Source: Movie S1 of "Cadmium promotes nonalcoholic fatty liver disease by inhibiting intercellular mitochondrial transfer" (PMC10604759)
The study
The authors use the mouse hepatocyte line AML12, and mice, to ask whether mitochondria can pass between liver cells, and whether cadmium exposure affects this and the build-up of fat in the cells.

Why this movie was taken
It is one of two live-cell movies cited with the first figure panel. AML12 cells were transfected with the plasmid pCMV-Mito-AT1.03, which expresses a fluorescent ATP-indicator protein carrying a mitochondrial localization signal; here it serves as a mitochondrial label (green). From about 12 h after transfection, cells expressing it were checked under a fluorescence microscope and then moved to a live-cell workstation (Zeiss AXIO Observer 7). There is a single panel with one green channel; cells without the label are not visible as such. The frames shown carry no clock, scale bar or treatment label, and the frame interval is not given. The figure legend mentions 5 µM cadmium for 6 h, but it is unsure whether these cells were treated; the text introduces the movie without mentioning cadmium.

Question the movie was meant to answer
How do labelled mitochondria behave over time within and between neighbouring hepatocytes, and do any pass from one cell to another?

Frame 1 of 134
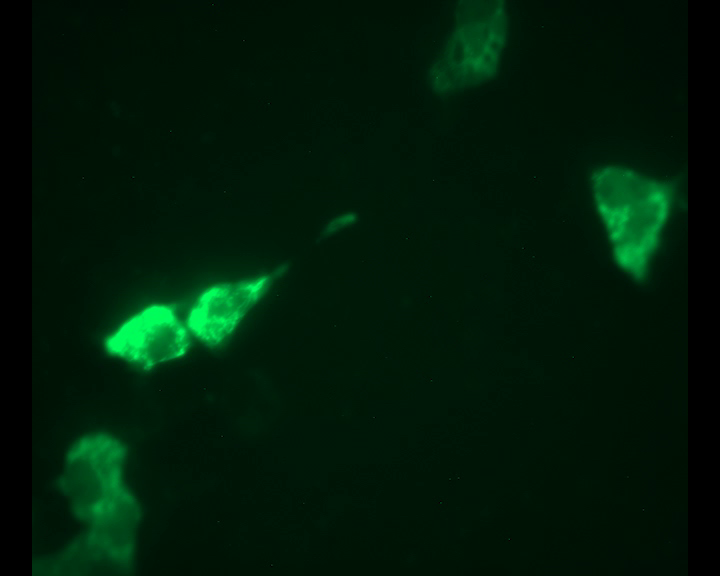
These AML12 hepatocytes carry mitochondria as a mobile network that makes ATP and burns fatty acids; motors move it along microtubules while fission and fusion reshape it. In other cell types, mitochondria can also pass to neighbours through thin membrane bridges or in released vesicles, and the experiment asks whether hepatocytes do this. Mito-AT1.03 marks the mitochondria of transfected cells only, so a transfer would be clearest as labelled organelles entering an unlabelled cell, which would be invisible here until then. Brightness in this single channel mainly follows reporter expression and mitochondrial density, and cannot be read as ATP level.

At the start, two strongly expressing cells lie side by side, possibly daughters of one division. Their mitochondria crowd around darker nuclei, densest on one side of the first cell and resolved into threads in the second. The second cell tapers into a process holding label, and a separate labelled segment lies farther along the same line. It is probably the mitochondria-filled end of that process, joined by a stretch too thin or poorly labelled to see, but a detached fragment or part of another cell is possible. The other cells express less, and their blurred signal may reflect focus or untargeted reporter. No transfer can be judged yet.

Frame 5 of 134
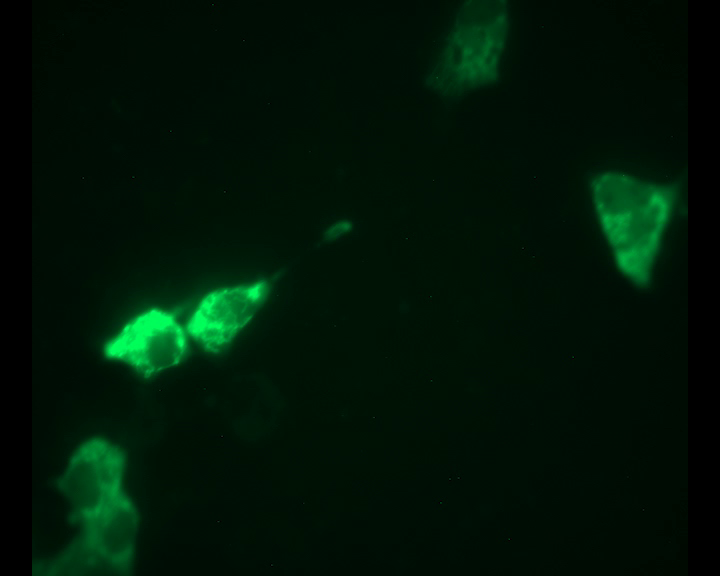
The second cell appears to be drawing mitochondria back out of its process. The labelled stretch beyond the cell body thins and dims step by step, while mitochondria gather into a dense cluster at its base, probably carried by motors along microtubules or pulled in as the process retracts. A focus change could add to the thinning. The separate segment shortens, and its far end shifts slightly toward the cell even after allowing for a small drift of the whole field. A very faint strand now spans much of the gap, which favours the segment being the swollen tip of this same process over a detached fragment.

In the first cell, mitochondria now outline a rounder, clearer nucleus, and a short faint projection beside the neighbour is easier to see, though no labelled organelle can be followed along it. A barely visible round outline below the pair may be a very weakly expressing or autofluorescent cell. Mitochondria are being redistributed, with no visible transfer.

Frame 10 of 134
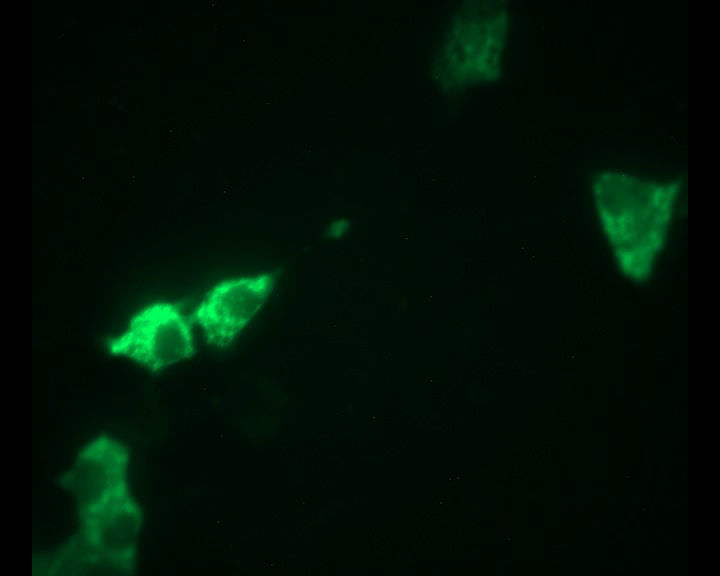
The second hepatocyte is now carrying material home from its far segment. A faint labelled speck leaves the segment's near end around frame 8 and moves step by step toward the cell, reaching about halfway across the gap by frame 10. It keeps to the line of the process, so a mitochondrion or a small swelling is probably travelling inside a tube too thin or weakly labelled to see. This makes the segment very likely the tip of the same process and argues against a pinched-off fragment. The segment meanwhile shortens and rounds, and comes slightly closer to its cell beyond the shared drift.

The same cell spreads out the mitochondria packed at the base of its process into threads, while the first cell's mass opens into a coarser mesh. Motor transport and network remodelling probably drive this, though a focus change or bleaching could also make crowded mitochondria look more separate.

The pair starts to part: a dark cleft opens between the two cells from one side, but by frame 10 a short labelled strand still joins their facing corners. No labelled organelle is seen crossing it and none appears in an unlabelled cell.

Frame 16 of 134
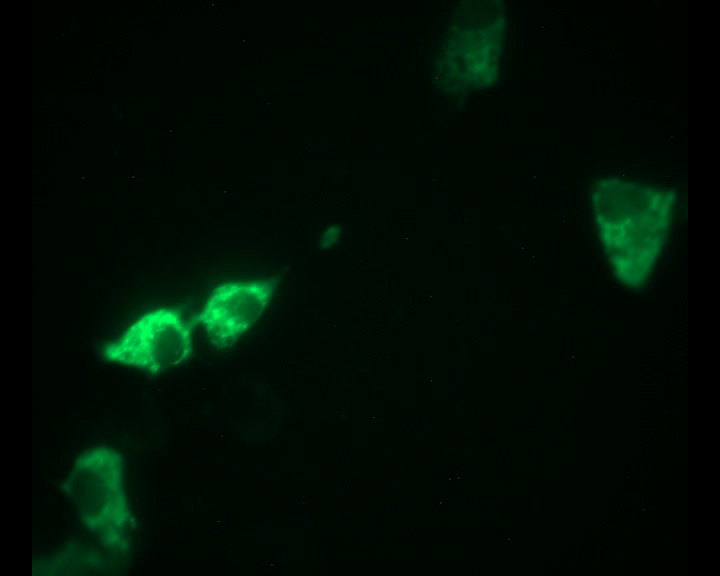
A second cell, or cell-like lobe, attached to the lower hepatocyte appears to burst. Label spreads in patches over its dark round nucleus, a pale bulge swells from its side, and within about three frames its diffuse signal is gone, leaving small labelled specks. Membrane rupture that frees untargeted reporter and strands mitochondrial debris fits this better than retraction. The lower hepatocyte beside it keeps its diffuse label, so the two probably did not share cytoplasm.

The paired hepatocytes keep parting, and the cleft between them widens around the strand at their facing corners. The strand is therefore probably what remains of an earlier close contact, perhaps a division bridge, rather than something newly built. Overlapping edges or out-of-focus glow could still contribute. No single organelle can be followed across, and with both cells labelled, neither exchange nor its direction can be read. The second cell's mitochondria thicken on the side facing this contact.

The speck in the second cell's process completes its inward trip, reaching the tapered base of the process by about frame 16. The connecting tube itself is no longer visible, but this directed travel supports continuity with the distant segment.

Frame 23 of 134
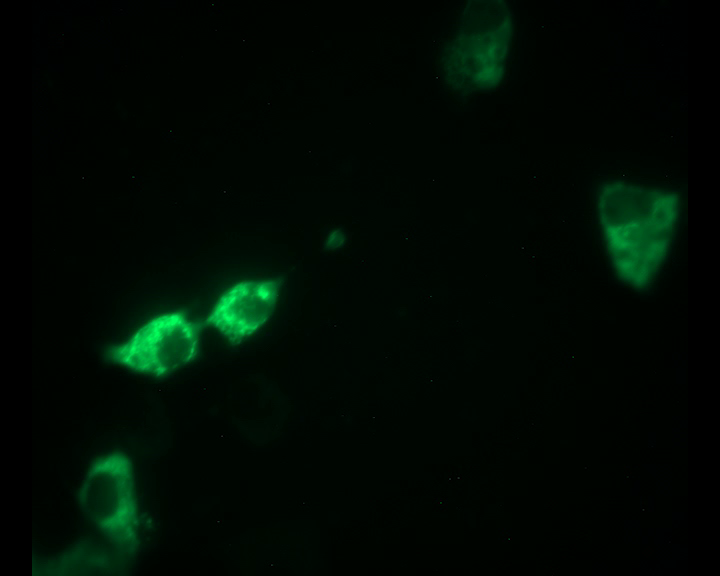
The paired hepatocytes keep their contact while shifting mitochondria within each cell. The second cell narrows its facing side into a point that ends on the strand, as expected if a real adhesion or bridge holds that corner under tension; that makes chance overlap less likely but does not prove the cytoplasm is continuous. The strand holds only faint label and no organelle can be followed through it.

The second cell also regathers mitochondria into dense clumps beside its nucleus, near the base of the process, so the earlier loosening there was not lasting. The speck that came in along the process stays near its tapered base. The first cell thins the label in its outer corner, most clearly midway through the interval, probably by withdrawing mitochondria toward the cell body, though that corner may be leaving focus.

The lower cell loses its small side point, while labelled specks remain beside it, probably debris of the lobe that burst. The right-hand cell shows a small dark round area in one corner, perhaps a vacuole or lipid droplet. The distant segment shortens slightly but mostly follows the shared drift, giving little new support for retraction.

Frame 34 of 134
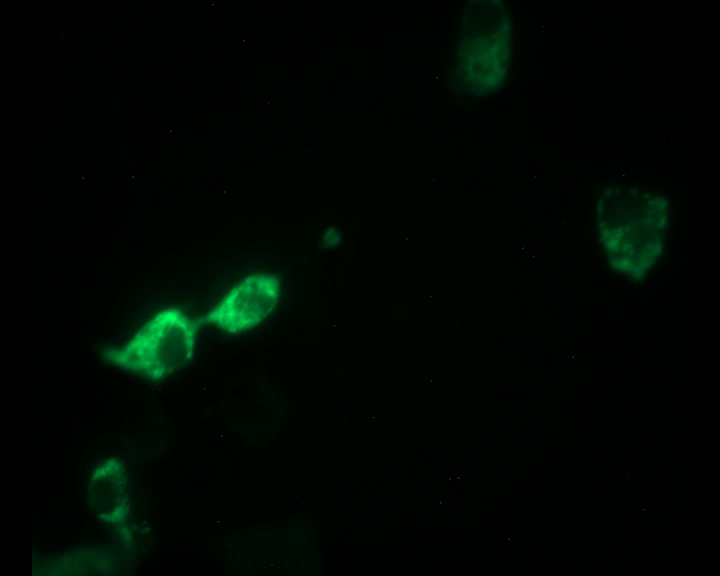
Two weakly expressing hepatocytes, the lower one and then the right-hand one, abruptly lose their diffuse label and keep only small, separate clumps of mitochondria around a dark nucleus. The lower cell changes first, with faint bulges from its top and side before it shrinks; the right-hand cell loses about half of its signal between two successive frames at the very end. The likeliest cause is plasma-membrane rupture, letting untargeted reporter escape while fragmented mitochondria stay behind, as in the lobe that burst earlier. A field-wide focus shift fits poorly because the pair and the upper cell keep their diffuse signal, but death is not proven.

In the second cell's process, a speck now travels outward, from the tapered base to about halfway to the distant segment. It is probably the speck that came in earlier, reversing direction as mitochondria on microtubules can, although it was hard to separate from the cell's glow in between. Traffic both ways strengthens the case for one continuous process.

The pair keeps its labelled strand. The second cell spreads its clumps back around the nucleus and loses its pointed outer corner, while the first refills its own. A very faint, broad cell becomes clear near the bottom, but without resolvable organelles, so late reporter expression is likelier than transfer.

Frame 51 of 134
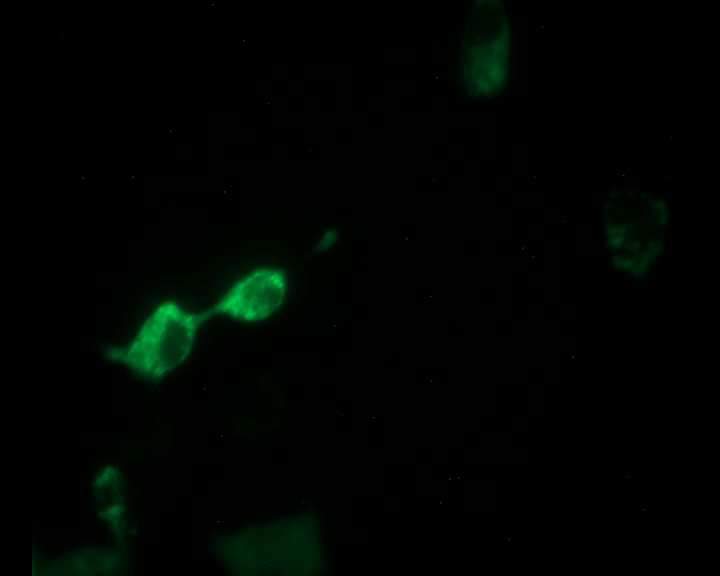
The paired hepatocytes are being drawn apart while staying joined. The labelled strand lengthens and narrows as both facing corners taper smoothly into it, so it behaves as a mechanically continuous link under tension. The strand's label still shows no separate organelle moving through it, so transfer remains unproven. The first cell also pinches its outer corner into a necked process, probably emptying or retracting it.

The speck in the second cell's process finishes its outward trip and reaches the distant segment by about frame 42, then stays at its near end. The segment itself stretches from a blob into a teardrop pointing at the second cell, as that cell shifts toward it. Together these fit a tethered tip that exchanges mitochondria or small swellings with its cell body, though no continuous strand is visible.

The right-hand and lower cells keep fading without regaining diffuse label. The right-hand cell's clumps hold their places, which strengthens the case for membrane failure and lost motor transport, with bleaching perhaps contributing.

Near the bottom, the faint cell brightens steadily and evenly, with neither mitochondria nor nucleus resolved. New reporter not yet imported is likely, and arriving organelles would look patchier; rising autofluorescence or focus could contribute.

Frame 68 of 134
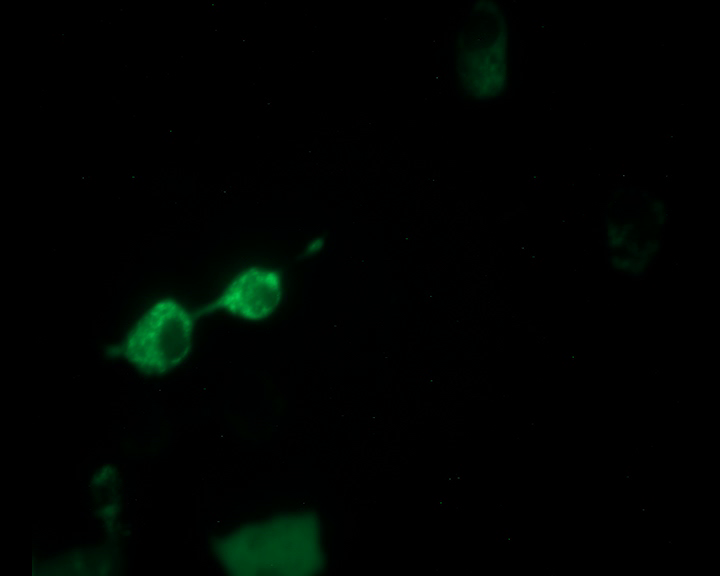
The paired hepatocytes are rounding up, drawing their bodies in while the strand stays attached. The first cell smooths away the shoulder that tapered into it, and the second shortens from an oval toward a circle, so the link now leaves two compact bodies as a thin thread. Actomyosin contraction with weakening adhesion to the dish is probable, from stress or normal shape change. The strand's label remains even, with no organelle seen crossing.

The second cell again packs mitochondria at the base of its old process. The distant segment sharpens into a spindle and moves toward that corner, faster late in the interval and beyond the shared drift, with a faint tail aimed at it. This strengthens the case for a retracting, tethered process, though the gap is not continuously labelled.

The bottom cell keeps brightening evenly while the ruptured-looking cells fade, so brighter illumination cannot explain it. Continued synthesis of reporter that is not yet, or not properly, imported into mitochondria fits best.

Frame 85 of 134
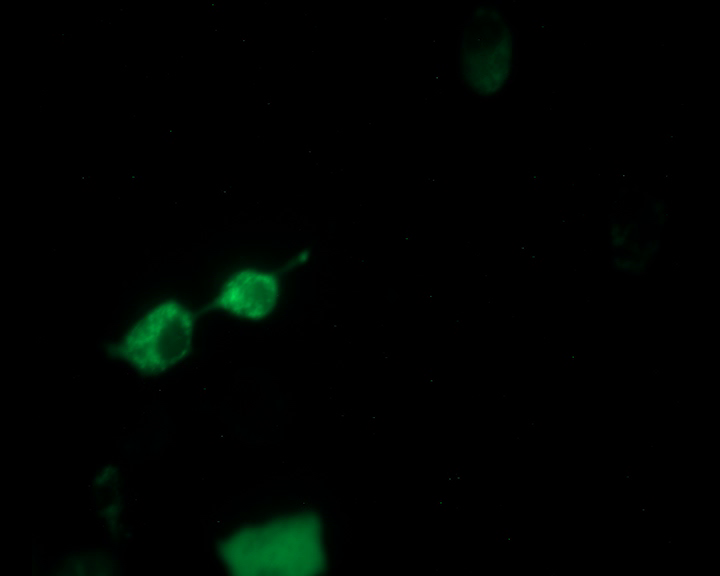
The second hepatocyte now visibly connects to the distant segment through a continuous labelled process, and it is reeling the segment in. A thin strand appears in the gap around the middle of the interval and then brightens, while the segment shrinks to a small knob much nearer the cell. This makes the swollen tip of a retracting process by far the best reading and largely rules out a detached fragment. The segment's mitochondria or reporter may be spreading back along the strand, although single organelles are not resolved. The cluster at the process base also loosens as label gathers on the side facing the first cell, so mitochondria are probably shifting across the cell body.

The link between the pair persists but grows thinner and fainter, with no organelle seen crossing.

The upper cell dims and rounds while keeping its diffuse label, unlike the ruptured-looking cells, whose clumps have nearly faded. The bottom cell still brightens evenly and draws in one corner. No labelled organelle is seen entering an unlabelled cell.

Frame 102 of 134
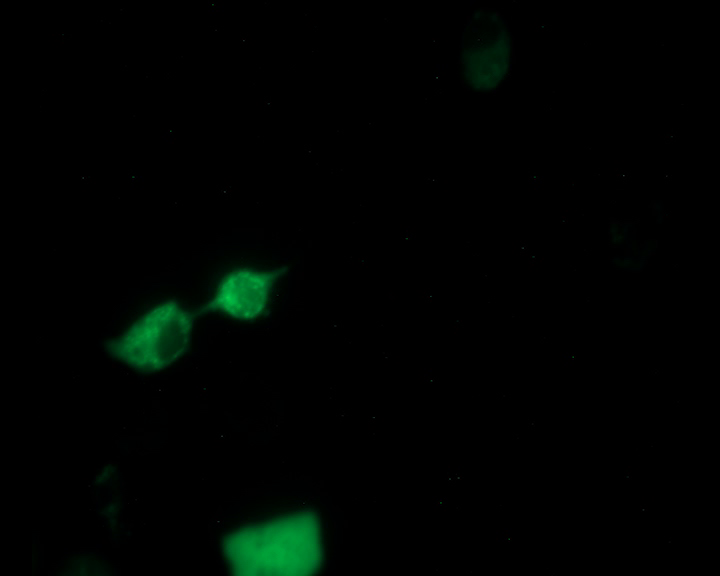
The second hepatocyte has almost finished taking its process back in. The terminal knob shrinks step by step and merges into the shaft, leaving a short, label-filled spike on a broadened base. The contents of the old tip, mitochondria or reporter, are therefore probably returning to the body that sent them out. This is recovery within one cell, not transfer.

That cell also becomes smaller and rounder and shifts slightly toward its neighbour, perhaps because the shortening process no longer anchors its far side. Its mitochondria look more granular and evenly spread; fission is possible, but rounding lifts the cell and blurs threads. The first cell fills in its necked outer corner as a broad wedge, so that corner was not being permanently emptied.

The link survives without further thinning, as expected if tension has eased, and no organelle is seen crossing it. The ruptured-looking cells keep fading, while the bottom cell brightens slightly and draws in its edges, still without resolved mitochondria.

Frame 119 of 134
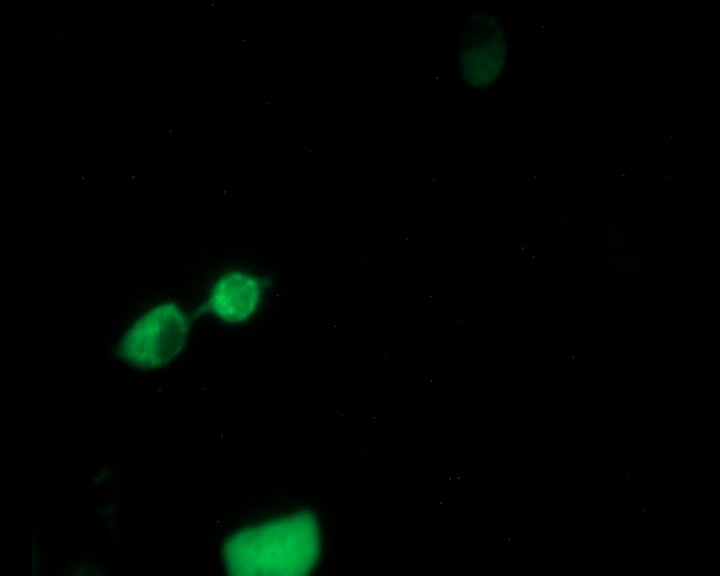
The second hepatocyte is starting to push labelled material into the link toward its neighbour. The link grows thin and faint through most of the interval, but from frame 117 label swells out of the second cell's end as a cone and extends toward the first cell over three successive frames, making the link thicker and brighter. The filling starts at one end while the cell bodies hardly change in brightness, so a focus change explains it poorly. Mitochondria or reporter-filled cytoplasm is probably entering, although a slackening strand that gathers its own contents could look similar. Nothing has yet reached the first cell as a separate body.

Before this, the second cell rounded almost completely, taking up most of its remaining process and leaving a short, faint nub. It also absorbed the earlier cone of cytoplasm at the base of the link and shifted toward its neighbour. Its mitochondria now form a bright rim, probably squeezed between nucleus and cell surface, with more label on the side facing the link. The first cell pulls in its outer corner, so the refilling seen earlier was probably a step in withdrawing it. Shared contraction and loss of adhesion fit, but the cause, including any cadmium effect, cannot be read here.

The ruptured-looking cells have almost vanished, with no recovery. The bottom cell brightens slightly, still without resolved mitochondria.

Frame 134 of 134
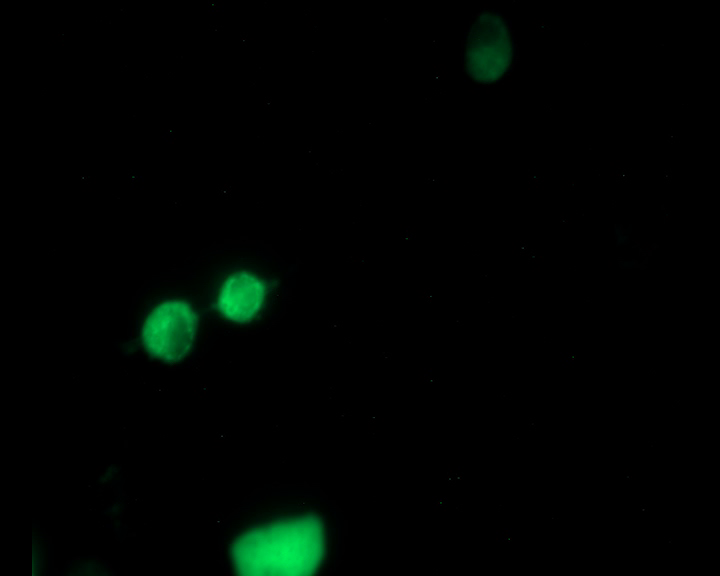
A discrete labelled body now passes along the link from the second hepatocyte toward the first. The material that had begun to fill the link condenses by frame 122 into a short rod, about a quarter of the second cell's width, which keeps moving the same way, shortens and merges with the first cell's facing corner by frames 126 to 128. The link behind it thins until its middle is barely visible. This is what a mitochondrion or small cluster carried through an open bridge would look like. A reporter-filled swelling sliding along the membrane is also possible, and because the first cell is already labelled, the body cannot be followed beyond its corner to show that it entered the cytoplasm. It is the movie's best candidate for transfer. The gap does not widen, and rupture of the link is not shown.

The first cell follows its neighbour in rounding up. It steadily draws in its outer corner and changes from an oval to a near circle, while a faint labelled remnant stays at the old edge, probably a retraction fibre still stuck to the dish. Its dark nuclear area becomes less distinct, as expected if the cell thickens and mitochondria lie above and below the nucleus.

The bottom and upper cells look slightly brighter, and the ruptured-looking cells do not recover. A very bright round body, probably a loose expressing cell, briefly enters at the field's edge far from the pair.

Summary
AML12 hepatocytes arrange mitochondria by motor transport, network remodelling and changes in cell shape, and Mito-AT1.03 shows this in expressing cells only. Times are frame numbers, as the interval is unknown. At frame 1 two strongly labelled cells lie side by side, and the second has a process and a separate-looking distal segment. A labelled speck runs from the segment to the cell (frames 8 to 16), and a speck, probably the same one, runs back out (about 22 to 42), so the segment is very probably the tip of that process. A continuous shaft is visible by frame 85, and the process is almost fully retracted by frame 102. As the pair parts, a labelled strand stays between their facing corners from about frame 10; it is stretched thin by frame 51. Between frames 117 and 128 labelled material leaves the second cell, forms a short rod in this link and merges with the first cell's corner. Both cells end nearly round. A lobe or cell beside the lower hepatocyte (frames 11 to 14) and then two weakly expressing cells (frames 31 to 35) abruptly lose diffuse label, probably after membrane rupture. Another cell emerges by frame 34 and brightens evenly.

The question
The movie answers the question partly. Within cells, mitochondria gather, spread and regather (frames 5 to 68), small labelled bodies travel both ways along a process, and process contents probably return to the body (frames 85 to 102). Between cells, the rod that moves from the second to the first cell (frames 117 to 128) is a good candidate for transfer, because its start, direction and arrival at the far end can all be followed. It does not prove transfer: the rod could be a reporter-filled swelling, and as both partners carry the same label it is lost once it reaches the first cell. In other work, AML12 cells passed LC3 puncta through a tubular connection to a neighbour (PMC12499425), so such links can carry organelles. The evenly brightening cell shows no arriving organelles, and any cadmium effect cannot be judged.

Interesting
First, the link carries its one clear cargo late, after the second cell has retracted its process and rounded. Contraction may push material through the bridge, or motors may carry it; this is a guess. It could be a leftover division bridge, a tunnelling nanotube or another cell-to-cell strand. Staining for actin, tubulin and midbody markers, together with photoactivating mitochondria in one partner, would distinguish them and test transfer directly.

Second, the lobe and two cells lose diffuse label abruptly while clumps or specks remain. This could be lytic death that releases untargeted reporter and leaves mitochondrial debris that neighbours might take up. I am fairly confident of rupture, but not of its cause. Propidium iodide, caspase and LDH assays, with untreated and low-light controls, would test it.

Third, the bottom cell brightens without resolved mitochondria (frames 34 to 134). Its reporter may outpace import, or import may be failing because membrane potential is low. In the companion movie a cell with clear mitochondria also turns evenly bright as it rounds, so loss of targeting or resolution during rounding is possible too. Rising signal is certain; the mechanism is a guess. TMRM, TOM20 staining and an untransfected control would separate these.

